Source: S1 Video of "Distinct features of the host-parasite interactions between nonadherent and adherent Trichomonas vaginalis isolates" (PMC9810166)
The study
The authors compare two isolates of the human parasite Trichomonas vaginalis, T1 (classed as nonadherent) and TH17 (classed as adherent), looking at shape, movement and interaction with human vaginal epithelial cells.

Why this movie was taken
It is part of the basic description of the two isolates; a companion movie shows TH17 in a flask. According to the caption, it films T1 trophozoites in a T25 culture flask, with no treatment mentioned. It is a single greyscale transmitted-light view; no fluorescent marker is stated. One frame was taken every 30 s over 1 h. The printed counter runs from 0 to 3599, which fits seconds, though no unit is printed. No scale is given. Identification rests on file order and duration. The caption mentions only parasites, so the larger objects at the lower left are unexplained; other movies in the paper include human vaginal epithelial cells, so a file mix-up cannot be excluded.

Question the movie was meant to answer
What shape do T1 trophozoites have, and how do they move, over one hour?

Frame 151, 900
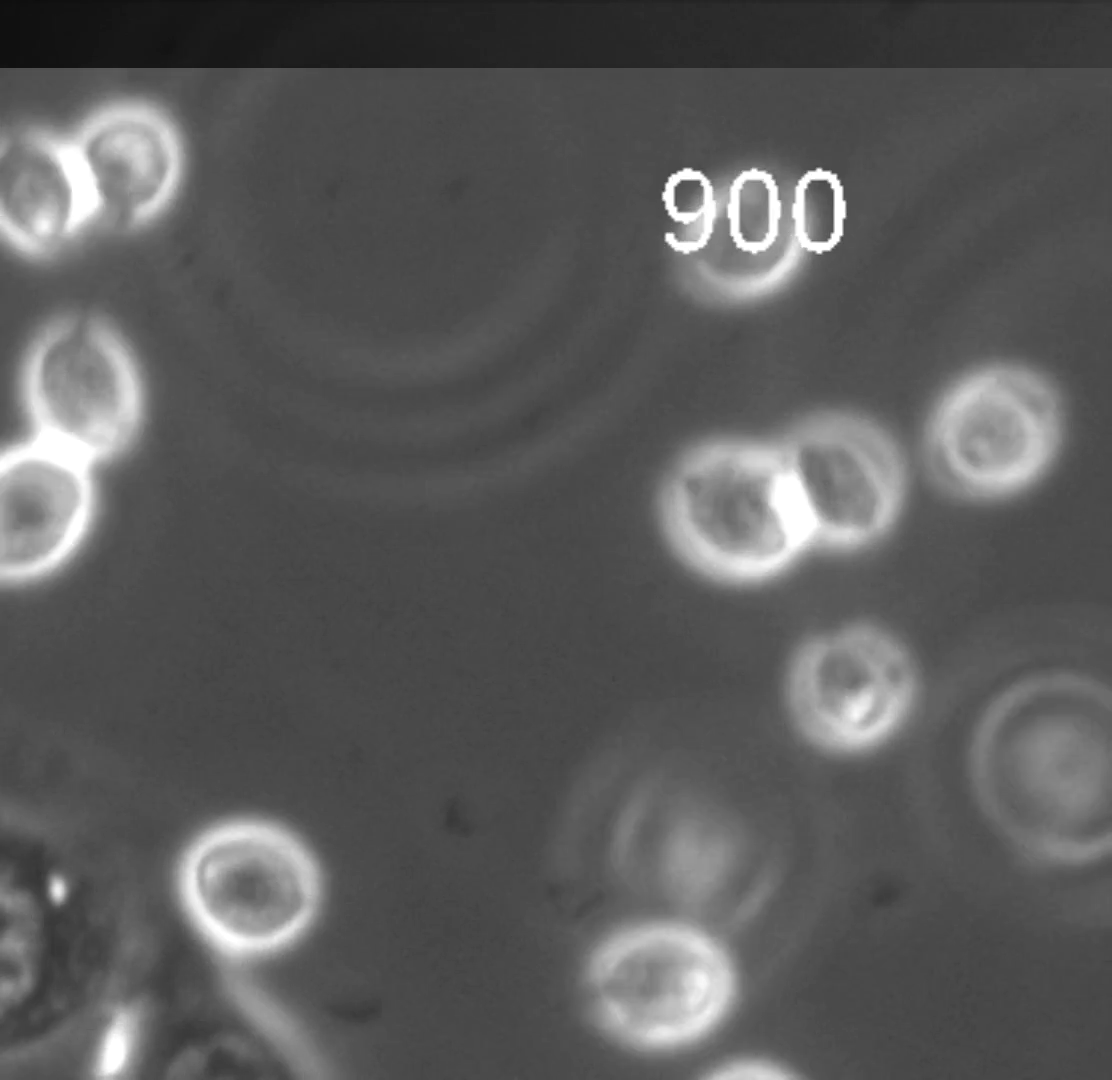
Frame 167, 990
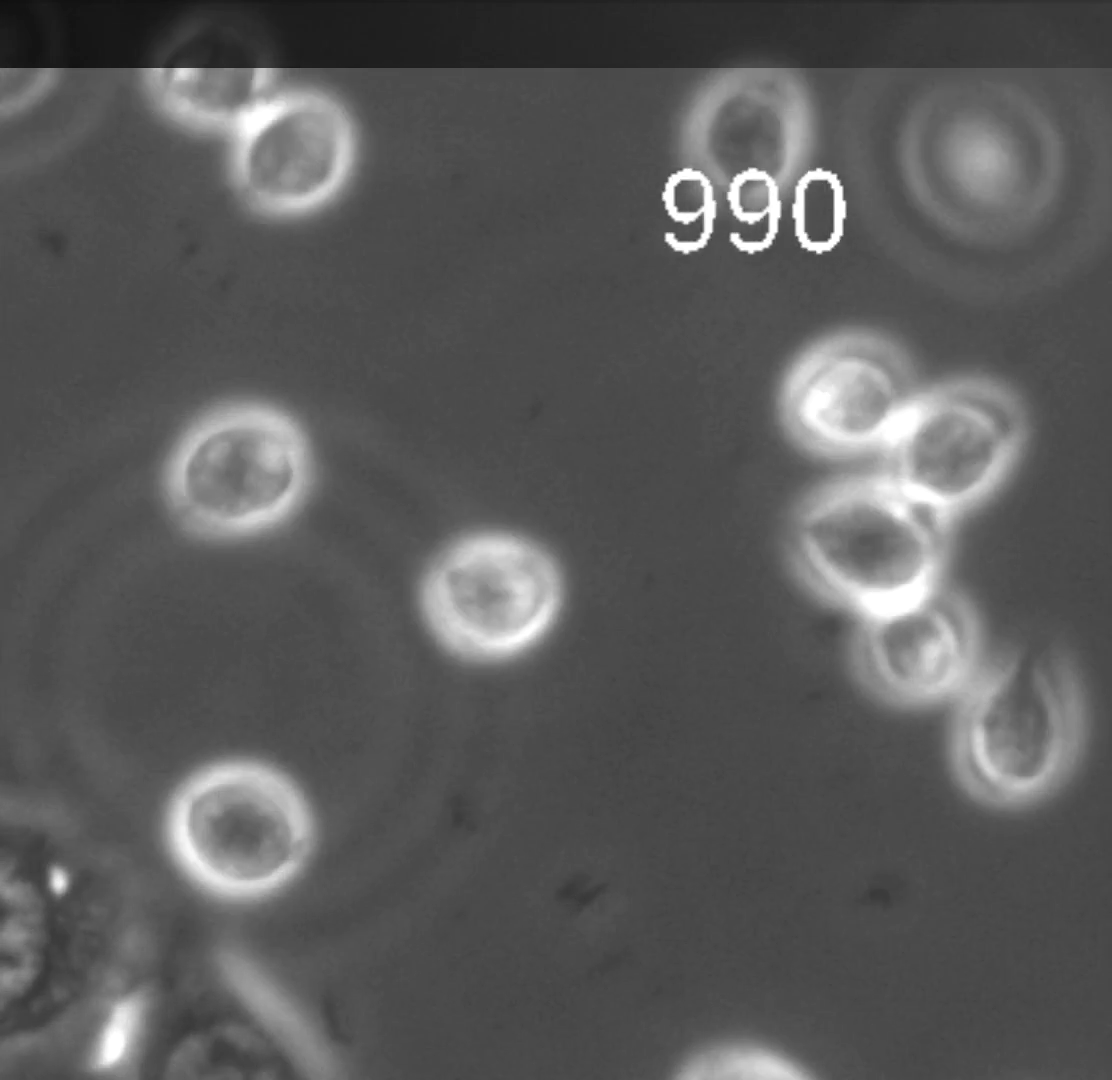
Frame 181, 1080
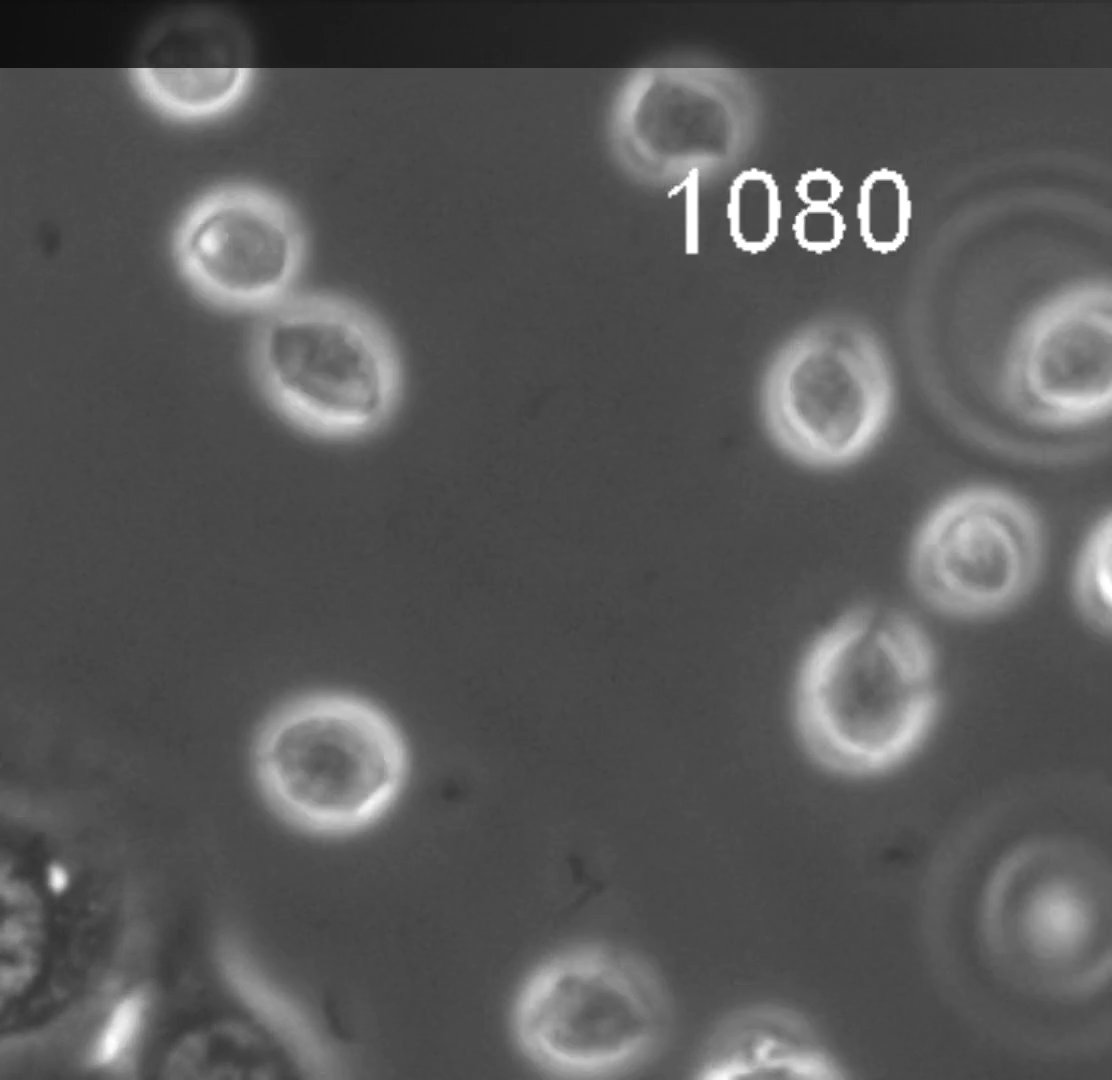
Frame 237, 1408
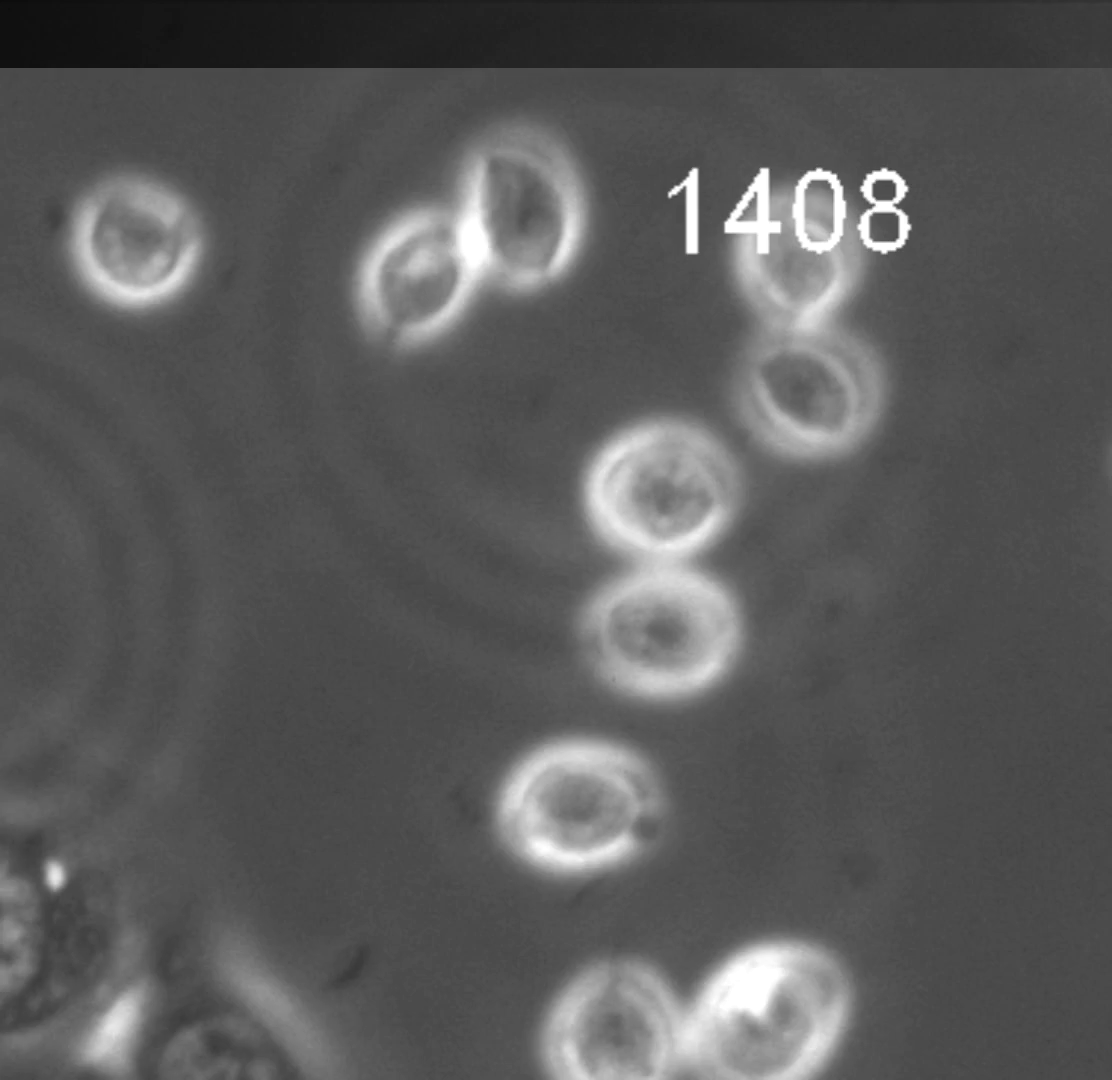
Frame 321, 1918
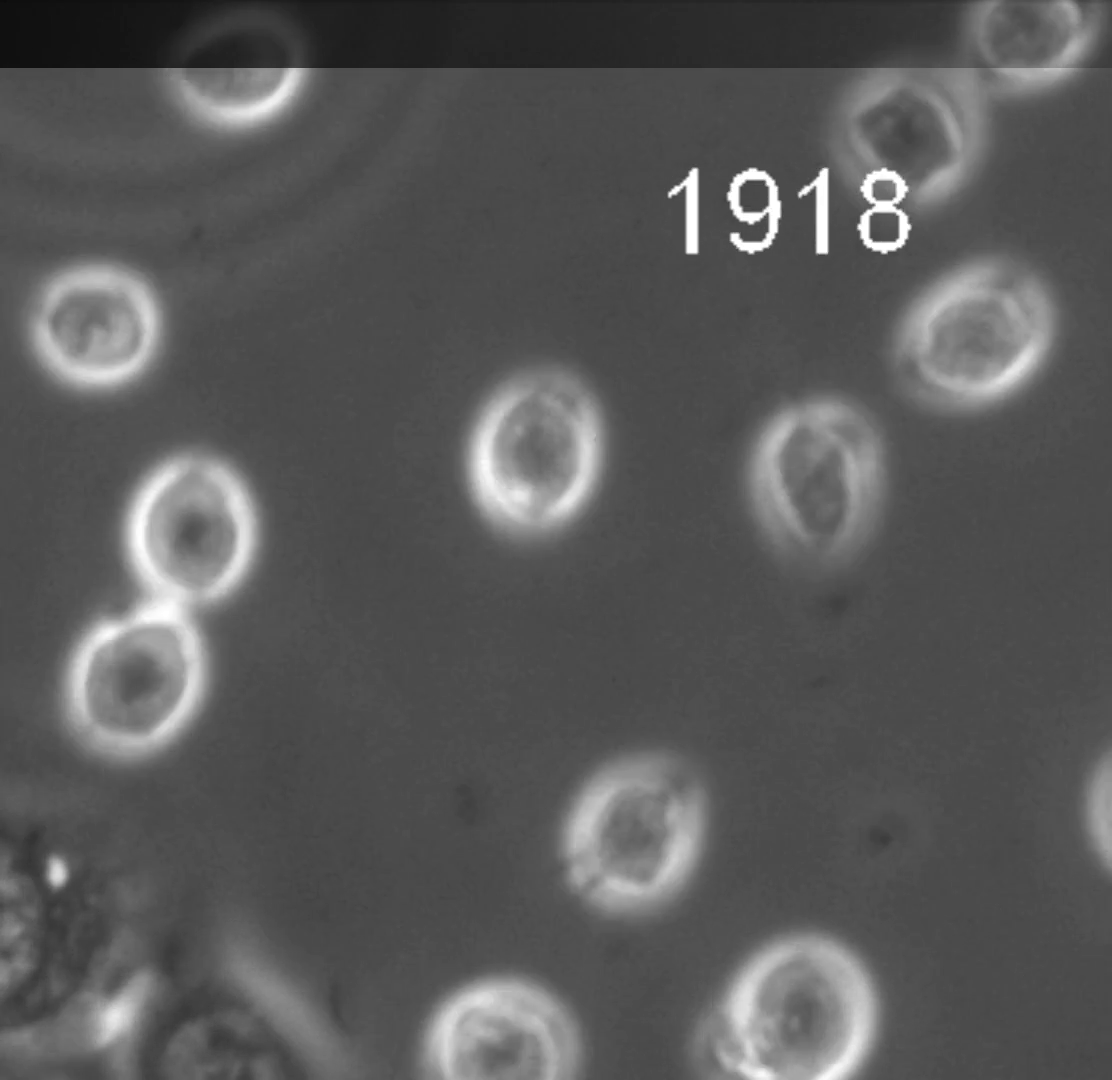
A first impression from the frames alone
One trophozoite seems to make a slow, persistent traverse of the floor instead of jostling in place. Seen: in the sheets at 1080, 1109, 1198, 1318, 1408, 1440, 1528 and 1620, a large ovoid cell is found each time a little nearer the host-like cells. By eye it covers roughly three to four body lengths in about nine minutes, with almost no backtracking. A small dark spot on its rim at 1109, 1408 and 1440 supports a single identity. The host-like cells stay fixed and a neighbouring small cell moves differently, so uniform flow or stage drift is unlikely. Known: T1 is described as mostly flagellate, and crawling is associated with amoeboid adherent cells. Inference: a compact cell that creeps persistently could be gliding by flagella or undulating membrane against the plastic, moving by weak actin-based traction without spreading, or biased toward the host-like cells. My notes described only local shuffling and did not link these positions.

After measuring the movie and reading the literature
A compact parasite slowly wanders across the floor
One rounded Trichomonas cell really does travel steadily across the flask floor for nine minutes, but it apparently came from the opposite direction and later turns past the larger cells without visible contact, so ordinary meandering by a slow swimmer is likelier than attraction or a special crawl, although what drives it was not tested.

First, what could not be tested: the cause. There is no fast imaging of this flask, no inhibitor movie of T1, and no matched movie with and without host cells. What follows concerns one cell.

The traverse is real. Over every distinct picture from clock 1080 to 1620, one large ovoid cell moves from right of centre to the lower left: 2.7 body lengths net, straightness 0.85, no step backward along its overall direction. Its steps are shorter than the distance to the next candidate, so a swap inside the window is unlikely. The dark rim spot is a poor guide because it moves round the cell. Neighbours do not share the motion, and cells not in contact show no common direction.

Is it special? Evidence points both ways. None of 20,000 random walks, even with other cells' turning habits, reached its displacement, but cell and window were picked after viewing. Its turns are gentler than the pooled value, and its squared displacement at eight minutes is several times that of other cells. Only five tracks last nine minutes, and it is the straightest. Yet shorter straight runs occur in 7 of 34 tracks; after removing the target, a possible re-appearance of it, and two during a disturbance, three clean others remain.

The wider track speaks against host attraction. Apparently the same cell had just run the opposite way, through a cluster. Afterwards it came within about 1.3 body lengths of a reference point on the host-like cells, turned upward without visible contact, met other parasites and moved away. Those extensions carry more identity risk than the window itself.

The cell stays compact, unlike the flat TH17 cells in S2. Cells here tend to move along their long axis, but time-matched alignment in the target itself is not significant. Flagellar propulsion near the floor is my preferred inference, not a result. Assuming a 10-um body, path speed is about 0.1 um/s, far below the paper's 2.63 um/s mean on slides, though its plot reaches almost zero. Thirty-second sampling favours slow cells.

The paper labels S1 axonemal motility and shows meandering T1 tracks elsewhere. A sister paper says T1 meets host cells only randomly. Verdict: motion confirmed, mechanism undecided, ordinary meandering likeliest; a distinct slow floor mode remains a minor possibility.

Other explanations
(1) Weak substrate traction or a distinct slow floor mode without spreading, about 13%. For: very slow, minutes-long persistence, excess displacement at 240-480 s. Against: long axis turns about 90 degrees around 1080-1200, no pseudopod seen; no actin test. (2) Passive motion by flow, convection or pushing, about 12%. For: contacts at 1350 and 1590-1620; touching cells correlate weakly. Against: no shared vector, steady motion between contacts. (3) Bias toward the host-like cells, about 5%. For: distance falls from 217/187 to 95/66 px. Against: no visible contact, then leaves; one cell cannot test attraction, and identity after 1920 is less secure. (4) Identity swap or selection artefact, about 5%. Against: step-to-spacing ratio. For: post hoc choice inflates the persistence.

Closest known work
PMC9810166 (opened): same isolate, meandering heterogeneous flagellar motility; differs in 1-min slide tracks at 10 frames/s. PMC10434240 (opened, passages): same two isolates; T1 stays oval, swims by flagellar locomotion, 'only randomly coming into contact with the hVECs', while TH17 crawls toward host cells; consistent with the later turn away; no slow-run analysis in the passages read. Left as new: only the minutes-long directed run at very low speed in one T1 cell. Not opened, leads only: PMC8630684, PMC3679542.

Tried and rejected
Stage drift and common flow. Identity swap within the window. Dark spot as a fixed landmark. Host attraction as a supported reading. Time-specific axis-motion alignment in the target: p=0.18, not significant. Claim that the run is fully typical: withdrawn, since only 5 tracks span 9 min and the target is straightest. S4 centroid tracking failed and is not used.

